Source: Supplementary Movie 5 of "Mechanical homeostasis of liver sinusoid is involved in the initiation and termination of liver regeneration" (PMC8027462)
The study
The authors remove two-thirds of the liver in rodents (partial hepatectomy) and study the three-dimensional structure of the sinusoids (the liver's capillaries) and the blood flow through them while the remaining liver regrows.

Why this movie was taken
It is one of three matching movies (normal liver, one day and three days after hepatectomy) used to measure blood flow; this one is one day after. The exposed liver surface of an anaesthetised animal (rat or mouse; not stated for this movie) was imaged at 488 nm with a high-speed EM-CCD camera. Single greyscale panel; no added dye is described. Erythrocytes were tracked and their movement measured over ten frames. Scale bar 30 µm. The printed clock runs from 0 to 5 min 53 s over 340 frames (about 1 s per frame), but the paper gives 0.04 s between frames, so the true time scale is unsure.

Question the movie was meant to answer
How do erythrocytes move through the sinusoids one day after partial hepatectomy, and how fast, compared with normal liver?

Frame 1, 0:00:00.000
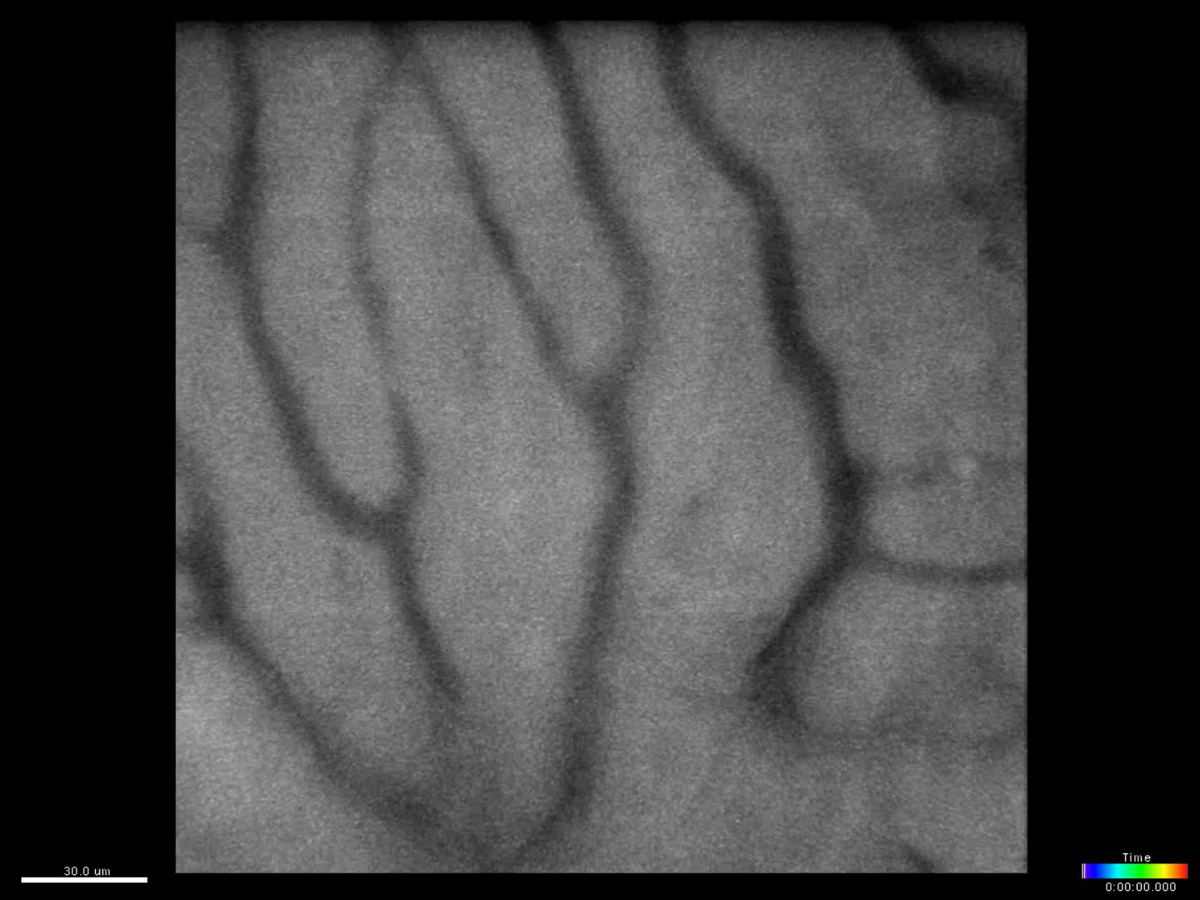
This is the surface of a living liver remnant one day after two-thirds of the organ was removed. Hepatocytes form plates, and between them run sinusoids, capillaries lined by thin, fenestrated endothelium that carry portal and arterial blood toward the central vein and let plasma reach the hepatocytes. After resection, the whole portal inflow enters a much smaller sinusoidal bed, so flow and shear per sinusoid are expected to rise. In other work, shear and portal-borne signals are linked to the start of regeneration. Tracking erythrocytes will test how fast blood actually moves here.

With no dye described, contrast probably comes from hepatocyte autofluorescence, with haemoglobin absorbing light in the blood-filled sinusoids, which therefore look dark. The sinusoids form a connected, open-looking network: several run roughly parallel, and pairs meet at Y-junctions. They are about 5–10 µm wide, close to the size of one erythrocyte, so cells probably pass in single file or nearly so. The intervening hepatocyte tissue is often 25–45 µm across, room for one or two cells, though their borders are not resolved. Some sinusoids fade where they probably dive out of focus. Individual erythrocytes are not distinct, and one frame cannot show flow direction, speed or any change from normal liver.

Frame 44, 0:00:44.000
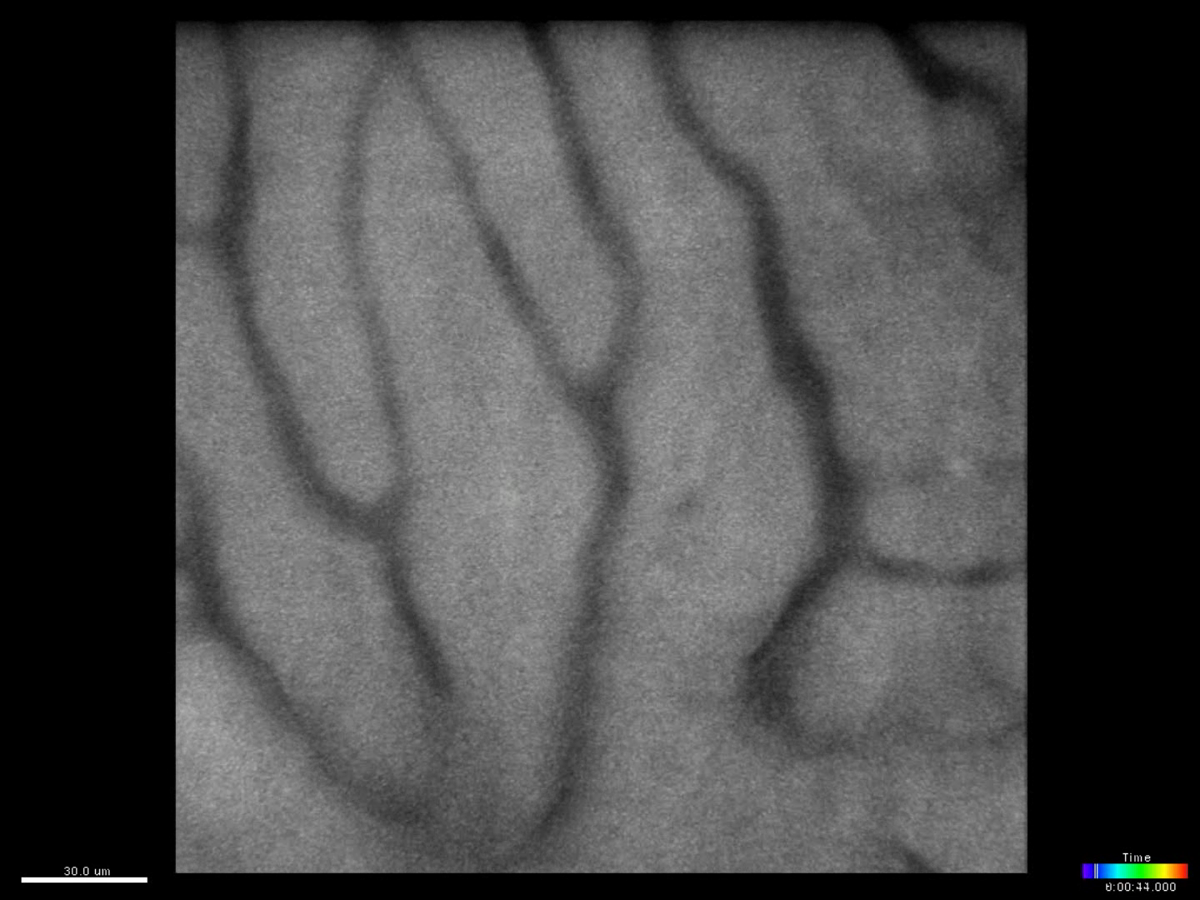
Blood streams steadily through the sinusoids. Denser erythrocyte groups and paler, probably plasma-rich gaps slide along each vessel from frame to frame, always the same way. The trunk carries blood to the central Y-junction, which divides it between the right limb and the thin branch. The slender sinusoid carries it away from its lower junction, and the thick right-hand sinusoid away from its branch point.

The patterns advance about 13 µm per frame in the right limb and thin branch, 14 in the thick sinusoid, 15 in the slender one and 19 in the trunk. A wider, faster trunk feeding two narrower, slower daughters fits conservation of flow. This is about 325–480 µm/s at the paper's interval, but only 13–19 µm/s by the clock. Intravital work in rats found about 200 µm/s in normal sinusoids and 500 µm/s after 70% hepatectomy (PMC4629903), so the shorter interval is much more likely.

Some darkness does not travel: the thin branch stays darkest about 40–50 µm from the junction, so vessel depth or lumen shape contributes. No channel closes, and the tissue drifts less than 2 µm. Single erythrocytes are not resolved; these are speeds of groups and gaps.

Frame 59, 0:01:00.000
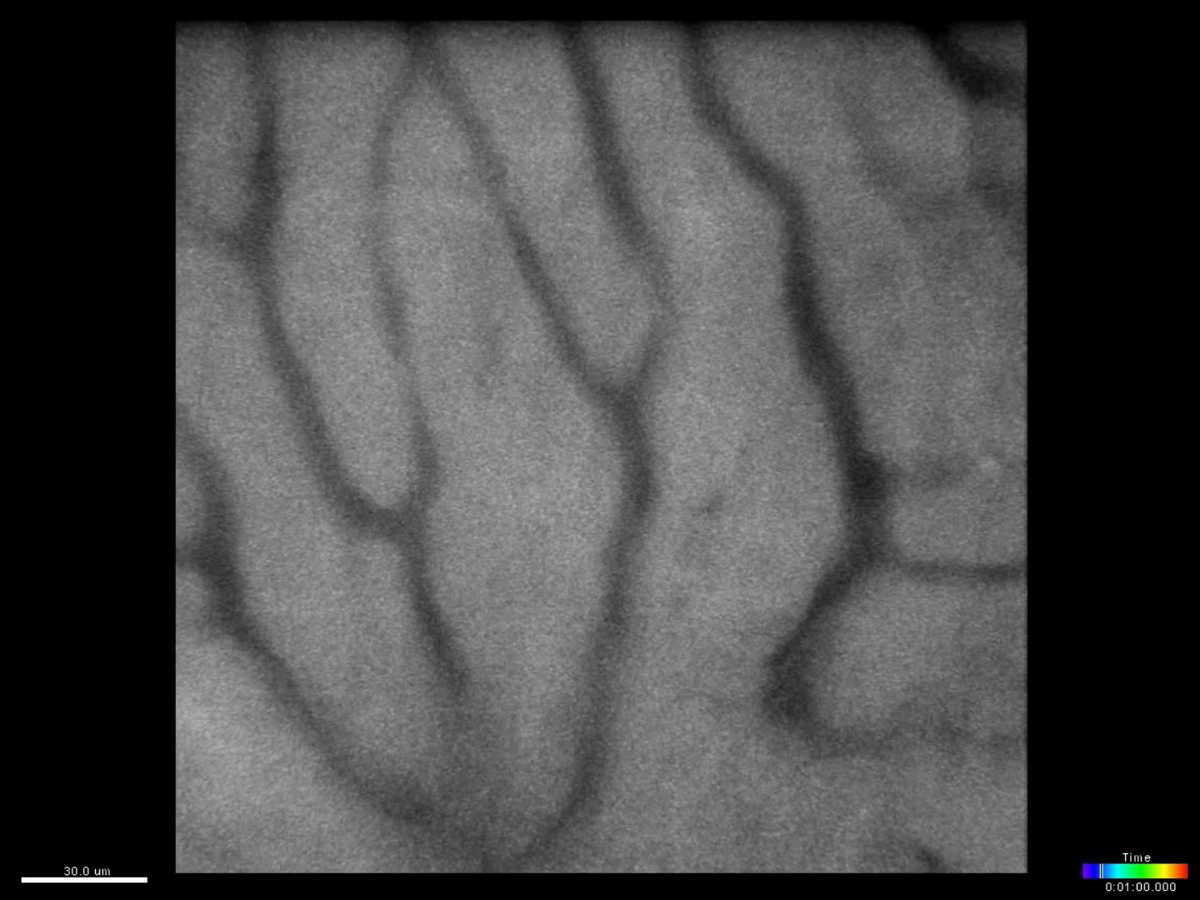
Erythrocyte groups and plasma gaps keep moving the same way through every sinusoid. In the right limb, a dense group above the bend moves on away from the central Y-junction, with a pale gap following it. The slender sinusoid becomes patchy because a dense group and several gaps travel along it, away from its lower junction. Steps of about 13–14 µm per frame in the right limb, thin branch, thick and slender sinusoids match the flow seen before, about 325–360 µm/s at the paper's interval.

In the last frame the right limb pales and narrows almost to a break at its bend, while the thin branch joining it and the trunk below stay dark. A short plasma-rich gap would explain this without closure.

The tissue also begins a smooth sideways swing of about 6 µm, mostly in the last frames, probably the start of a breath. Faint hepatocyte patches become clearer as it moves, so a small focus change could add to the paling at the bend. The swing runs across the vessels, so it cannot imitate movement along them. The thin branch's usual dark stretch stays with the tissue.

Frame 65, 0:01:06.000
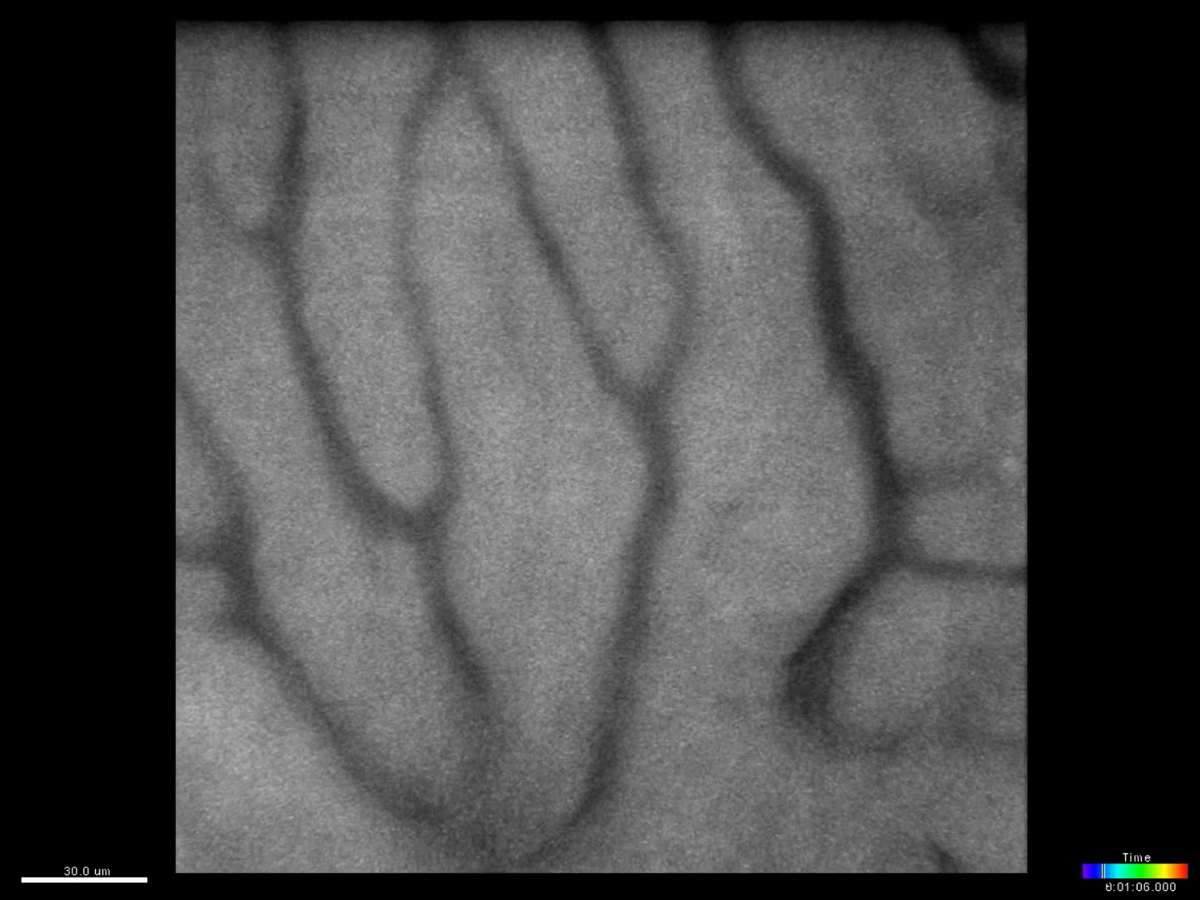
Blood refills the right limb's bend within one frame, so its near-break was a passing gap in the erythrocyte column and the vessel had not closed. Groups in this limb still advance about 12–13 µm per frame away from the central Y-junction, so the refilling cells came from the junction. The bend then varies but stays continuous, and remains paler than the limb above it. In the slender sinusoid, gaps separated by denser stretches continue away from its lower junction.

The tissue keeps moving in the same direction, a further 5 µm or so, and reaches the far end of its swing about 11 µm from where it rested. The limb therefore refills while the displacement is still growing, so a return of the focal plane cannot explain the refilling. The lasting paleness at the bend could partly be a change in depth during the swing. The thin branch's dark stretch varies at the same place, again suggesting local vessel shape or depth.

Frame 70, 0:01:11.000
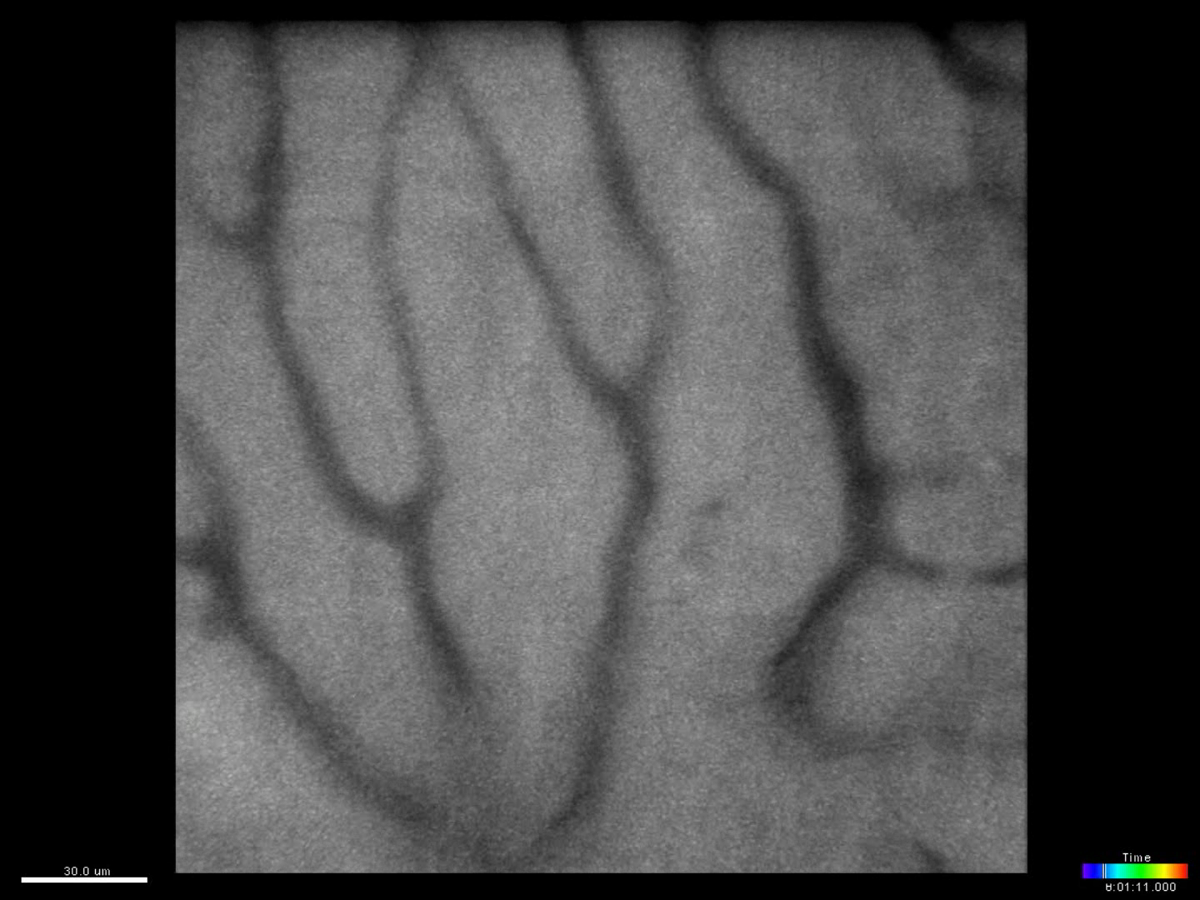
Blood keeps flowing through open sinusoids while the tissue returns from its swing. Groups in the right limb move about 13 µm per frame away from the central Y-junction, and those in the thick right-hand sinusoid about 14 µm per frame away from its branch point. The right limb fluctuates and ends paler between bend and junction, yet stays continuous. The side branch leaving the thick sinusoid finishes with a pale break between two darker stretches, as a passing plasma gap would produce, although a focus change could contribute.

The tissue is nearly still at first, at the far end of its swing, and then moves back by about 4–5 µm. This is the return of the same movement that began some fifteen frames ago and not a second swing. A single stroke lasting about twenty frames would take about 0.8 s at the paper's interval, plausible for a deeply anaesthetised rodent, but about 20 s by the clock. That favours the shorter interval, as the flow speeds do. The thin branch's dark stretch is carried with the tissue, which supports local vessel shape or depth as its cause.

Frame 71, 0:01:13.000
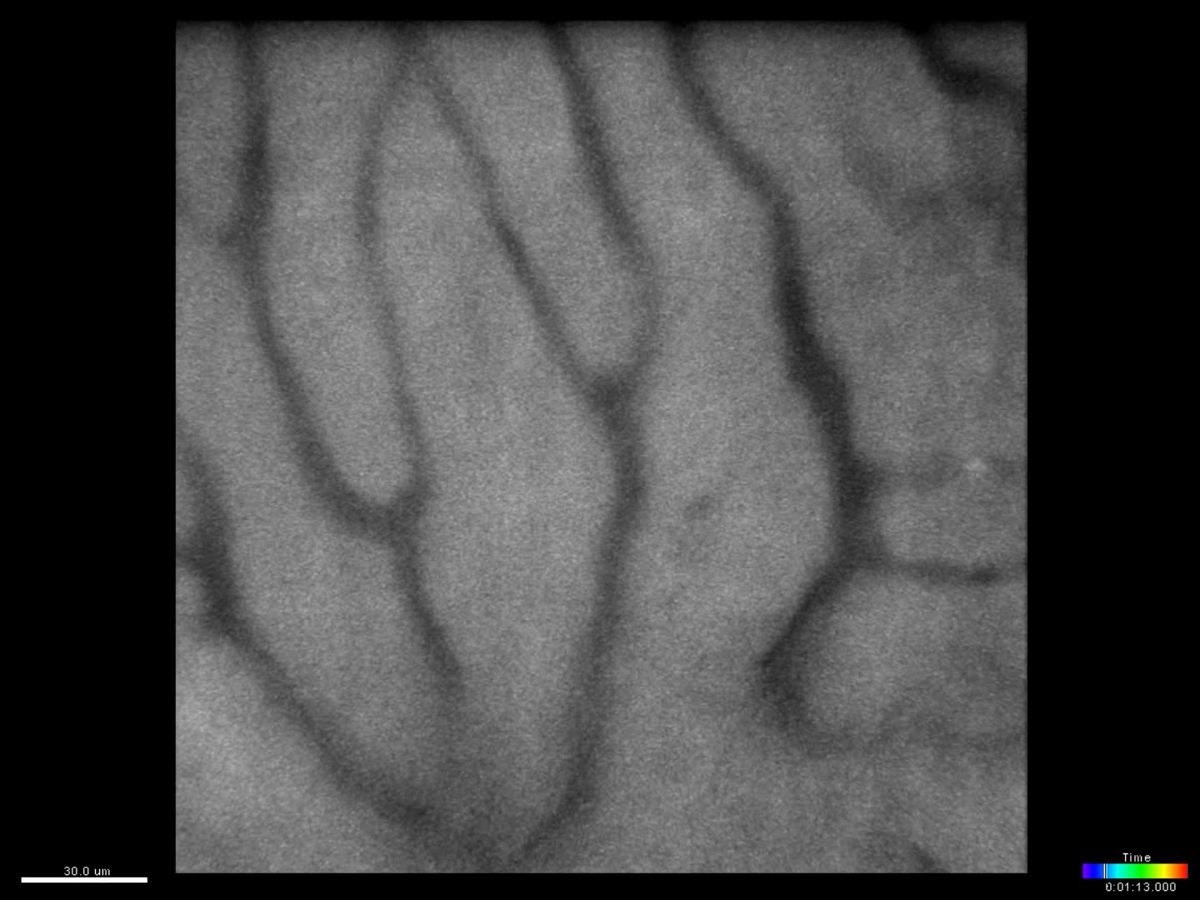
Erythrocytes travel unusually far between these two frames. Patterns in the right limb, thin branch and trunk are each displaced by about 28 µm in the usual directions, roughly twice a normal step. The printed clock skips a second here, so one acquired image is probably missing and the flow has not sped up. It also suggests that each clock second stands for one image.

In the thick right-hand sinusoid, the densest stretch, previously just above the branching region, now extends about 20 µm further along the vessel. This agrees with flow away from the branch point, while the upper bend becomes paler. The central Y-junction gains a compact dark patch that the trunk probably supplied, and the thin branch pales just beyond it. The side branch's pale break becomes a narrow, continuous channel with one dark spot, as a plasma gap passing outward would leave it. The thin branch's darker stretch stays with the tissue.

The tissue moves back by about 3 µm as its swing ends. Such vessel-by-vessel changes, along the vessels and not across them, reflect shifting erythrocytes.

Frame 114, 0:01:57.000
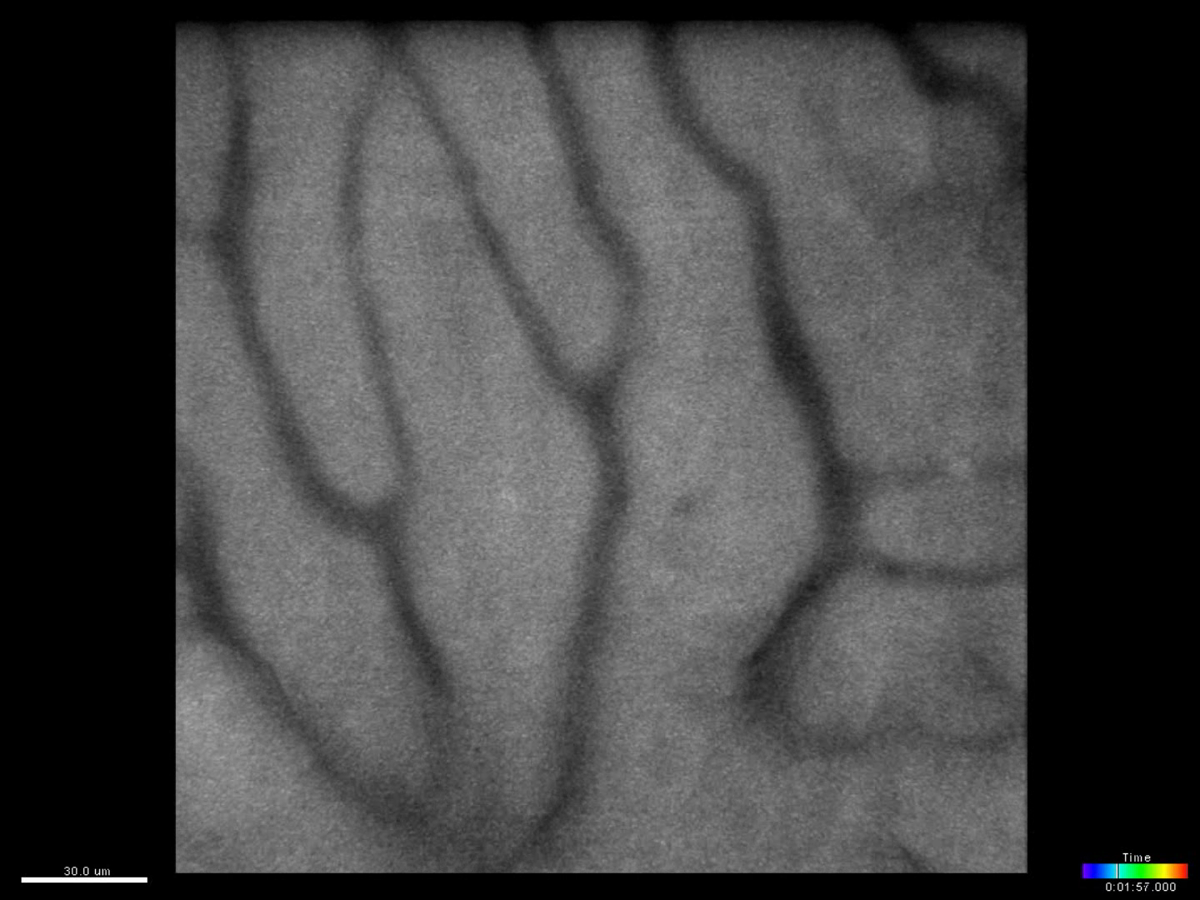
Blood keeps streaming in the same directions through open sinusoids, and plasma gaps make its course easy to follow. About a third of the way through, pale gaps pass in several vessels: along the slender sinusoid away from its lower junction, along the right limb away from the central Y-junction, and along the thick right-hand sinusoid away from its branch point. Each crosses the visible length in roughly six or seven frames. Average steps are 13 µm per frame in the right limb and thin branch, 13–14 in the thick sinusoid, 15 in the slender one and 19 in the trunk, unchanged from before.

These moving groups explain why the right limb fills, pales and refills, and why the side branch loses its dark spot. In the thick sinusoid, the dense mid-vessel stretch fades and becomes compact at the same place while groups run through it, so a wider or deeper lumen probably adds to the darkness there. The thin branch's dark stretch also varies in place.

The tissue settles by about 4 µm early and then rests, yet flow continues, so tissue motion does not produce these changes. No stoppage is evident.

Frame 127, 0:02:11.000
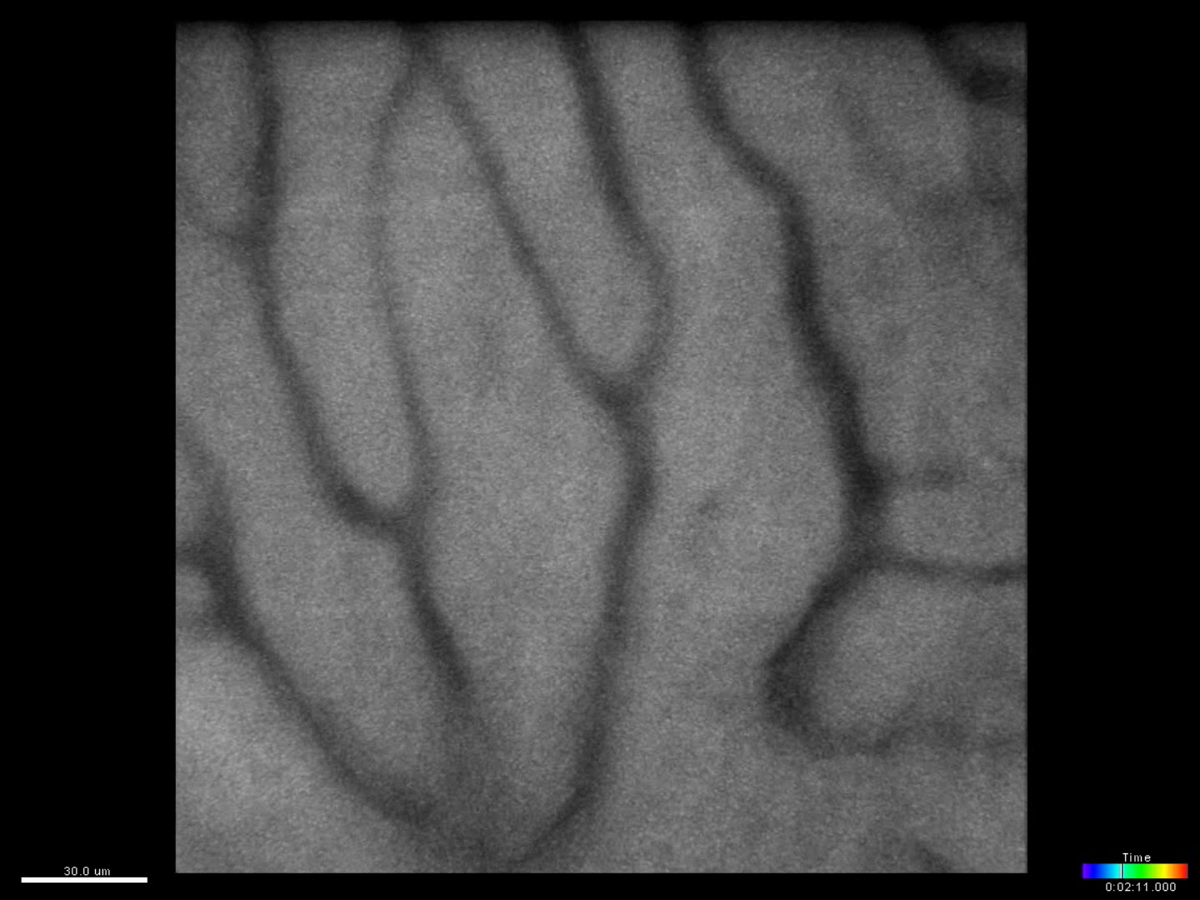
Erythrocytes keep arriving in irregular groups, most clearly in the right limb. Early on, a dense group moves from near the bend into the limb above, about 12–13 µm per frame and away from the central Y-junction. The bend fills and pales as other groups follow. A dark stretch nevertheless recurs above the bend while the bend stays paler. The same blood passes through both, so vessel depth or lumen size probably sets that contrast.

In the thick right-hand sinusoid, groups move about 14 µm per frame away from the branch point, while its mid-vessel dense stretch spreads out and re-forms in about the same place, again suggesting a wider or deeper lumen. In the slender sinusoid, groups continue away from its lower junction, and its far part ends pale.

A new sideways swing starts about halfway through and reaches about 6 µm. It resembles the earlier swing, as breathing should, and runs across the vessels. As the tissue swings, faint hepatocyte patches sharpen, so the late paling of the limb could be partly a focus change. No sinusoid closes.

